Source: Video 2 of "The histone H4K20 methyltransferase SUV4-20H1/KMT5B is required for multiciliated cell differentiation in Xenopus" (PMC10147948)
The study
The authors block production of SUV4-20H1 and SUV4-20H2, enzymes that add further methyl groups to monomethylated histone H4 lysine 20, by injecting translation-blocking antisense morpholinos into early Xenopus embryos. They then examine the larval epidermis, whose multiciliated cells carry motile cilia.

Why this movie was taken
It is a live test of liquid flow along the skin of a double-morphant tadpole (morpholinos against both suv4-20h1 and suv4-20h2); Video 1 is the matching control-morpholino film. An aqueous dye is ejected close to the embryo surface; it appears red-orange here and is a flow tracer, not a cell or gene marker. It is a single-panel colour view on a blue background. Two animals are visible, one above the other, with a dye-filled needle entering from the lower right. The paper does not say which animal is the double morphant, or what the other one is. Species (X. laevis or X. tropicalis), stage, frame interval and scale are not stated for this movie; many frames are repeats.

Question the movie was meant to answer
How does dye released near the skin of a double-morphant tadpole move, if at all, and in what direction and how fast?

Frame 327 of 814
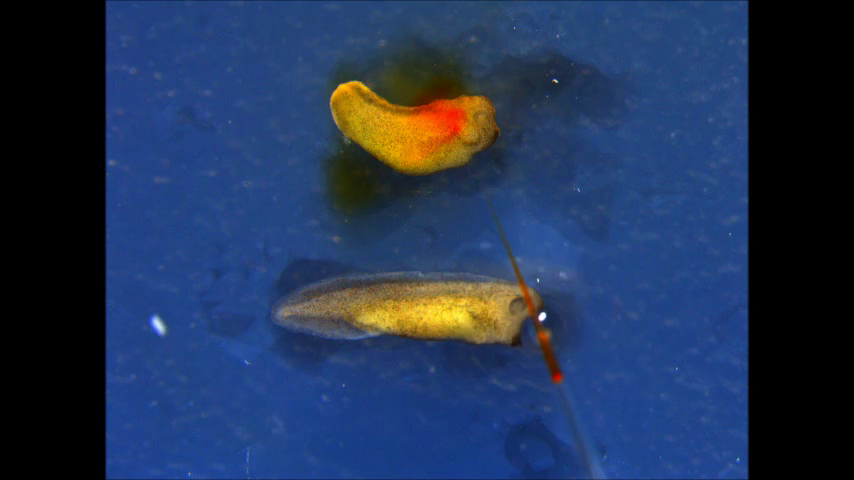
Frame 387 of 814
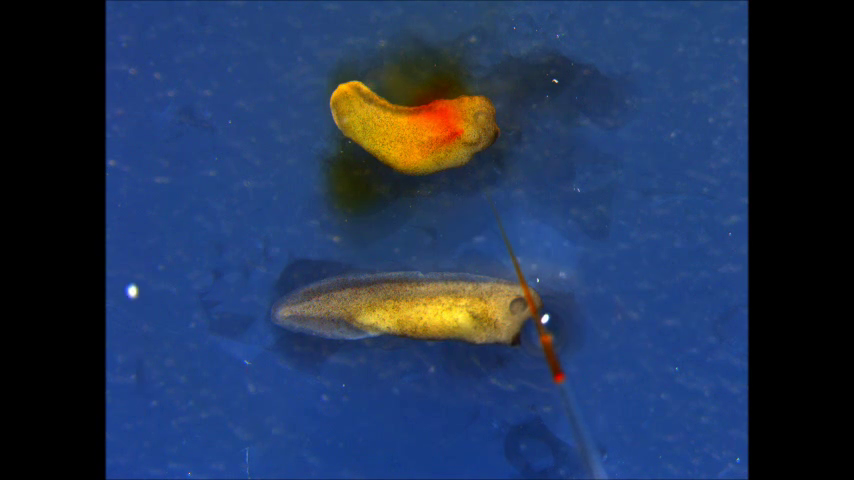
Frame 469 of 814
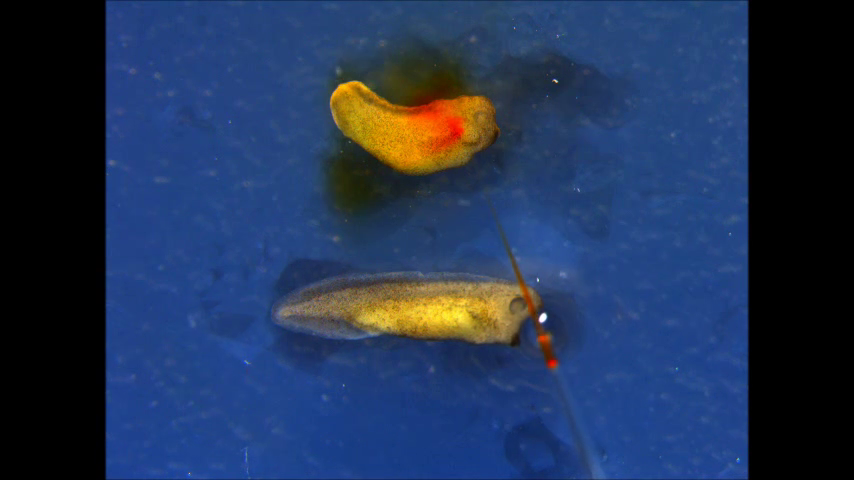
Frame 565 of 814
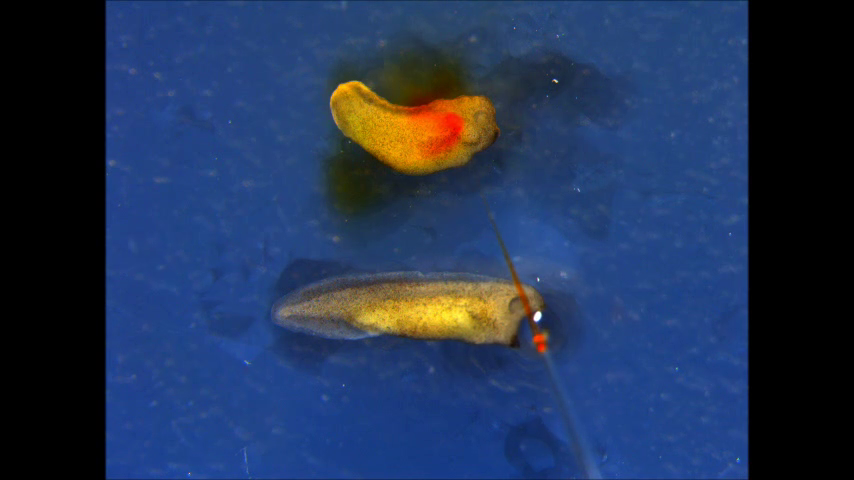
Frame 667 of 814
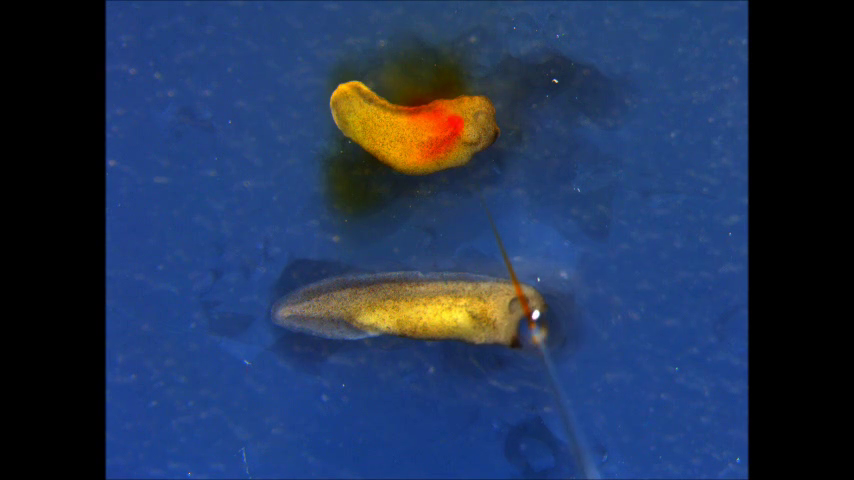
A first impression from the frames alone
Residual creep runs tailward and ventrally, which may be the normal flank direction at very low strength. Seen: in the quiet stretches 327-387, 565-649 and 667-811 the dye creeps toward the tail and down the flank, and already in frame 1 the patch has an oblique tailward-ventral tongue. Established: flow over normal Xenopus flank skin has a dorsal-to-ventral part as well as a head-to-tail part. The notes treat the ventral part as needing a special explanation. Inference: the direction is what surviving, correctly oriented multiciliated cells would produce. That would favour too few cilia or too little force over randomised basal body polarity. A bath current close to the skin, or dense dye sinking over a curved flank, could mimic it.

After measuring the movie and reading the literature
Weakened tadpole skin flow still runs tailward
In one frog tadpole depleted of two histone enzymes needed for skin cilia, seven of seven dye pulses on the flank still crept toward the tail, more slowly than in the healthy animal in the same dish; whether remaining cilia, sinking dye or a dish current drives the creep was not tested.

The skin of a frog tadpole is swept by multiciliated cells that push water toward the tail. The first reader saw dye on the double morphant creeping tailward and ventrally, and proposed that this is normal flow at low strength. The cause could not be tested: no morphant with paralysed cilia was filmed, dye density is unknown, and rootlets were not stained. There is one morphant and one control.

The tailward creep is real. The animal does not move, and dye arrives in seven pulses that fade at the inlet. All seven shift tailward. During the last, the head-side edge withdraws while the peak moves 15 pixels tailward, unlike simple diffusion.

The ventral part is weaker. All seven pulses slope down in the image, by 16-44 degrees, but the bent trunk itself tilts 14.6 degrees. Local vectors, corrected for that tilt, are ventral in only three of seven windows. The motion fans: the lower flank sends dye toward the belly, the upper flank toward the back. The dorsal pool darkens and the ventral one does not, and the tail-ventral front has nearly stopped by frame 469.

Video 1 shows the same dish and animals. Dye there goes to the straight animal, identifying the bent one as the morphant. The control moves dye tailward in four of four pulses, 6-20 degrees down, at about 100 pixels per 100 frames. The morphant runs at roughly a half to a ninth of that. Corrected pulse angles average about 17 degrees against 12, but only one of seven lies inside the control range, and the increment method gave unreliable angles on the control. Direction is similar only in the broad sense of tailward.

Surviving cilia are the leading explanation, at about 45%. Dense dye sliding off a convex flank predicts the two-sided fan, but also headward run-off, which is absent. A dish current crosses the morphant mainly toward its back; it could feed the dorsal branch and some tailward motion, but not the ventral branch.

The second inference, too little force rather than randomised polarity, does not follow. A partly scrambled field would leave a small mean flow too, and Pa2G4 morphants combine docking defects with disorganised rootlets.

The paper raises the same alternatives and settles on cilia loss from staining. Slowed flow with failed docking is known from PKP3 morphants. What remains is a tailward direction in one animal; two key papers were not readable.

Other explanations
1. Dense dye running down a convex flank (about 28% as main cause). For: dorsal and ventral fan, pools that stay beside the animal on both sides. Against: it should also run headward, but the head edge recedes; the bulging head could block it. Dye density is unknown.
2. Bath current, perhaps driven by the control's cilia (about 20%). For: particles drift through the dish in both films, beside the morphant at -3 to -17 tailward and -17 to -35 px/100 fr toward the back, similar in size to the dye creep; fits the dorsal branch and the darkening dorsal pool. Against: opposite to the lower, belly-ward branch.
3. Needle jet or diffusion (about 7%). The needle points up-left, so a jet could push tailward and dorsal but not ventral; motion continues while the inlet fades; the head edge does not spread.
4. Partly randomised polarity with a small mean bias: not excluded and not separable from few cilia by this film.

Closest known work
Nearest: PMC12155070 (opened): PKP3 morphants, docking defect with slower bead flow; same kind of result, different gene; residual direction not given in passages read. PMC10147948 (source, opened): reduced flow from few cilia; no direction. PMC11535434 (opened): Pa2G4 morphants combine docking and actin defects with disorganised rootlets, so a docking defect need not leave polarity intact; main caution. PMC4741028 (opened): normal effective stroke is posterior. PMC9018822 (opened): flow along the longitudinal axis; formin inhibition lowers flow and disrupts polarity. PMC8233316 (opened): bead flow about 400 um/s in normal embryos. PMC2720401 (Mitchell 2009) and PMC3294091: tried, not available, so the dorsal-to-ventral part of normal flow was not checked in print. Left as new: only that residual creep in this one morphant is tailward, with rough same-dish comparison.

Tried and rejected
Whole-patch centroid: confounded by new pulses. Fixed-window control increments: overlapping pulses gave angles from -79 to 96 deg, replaced by ridge tracking; so the increment method did not pass its own positive control in Video 1, and the morphant angles are less secure for it. Stage drift rejected. Pure diffusion disfavoured by the receding head edge. Particle links over textured skin ignored as noise.

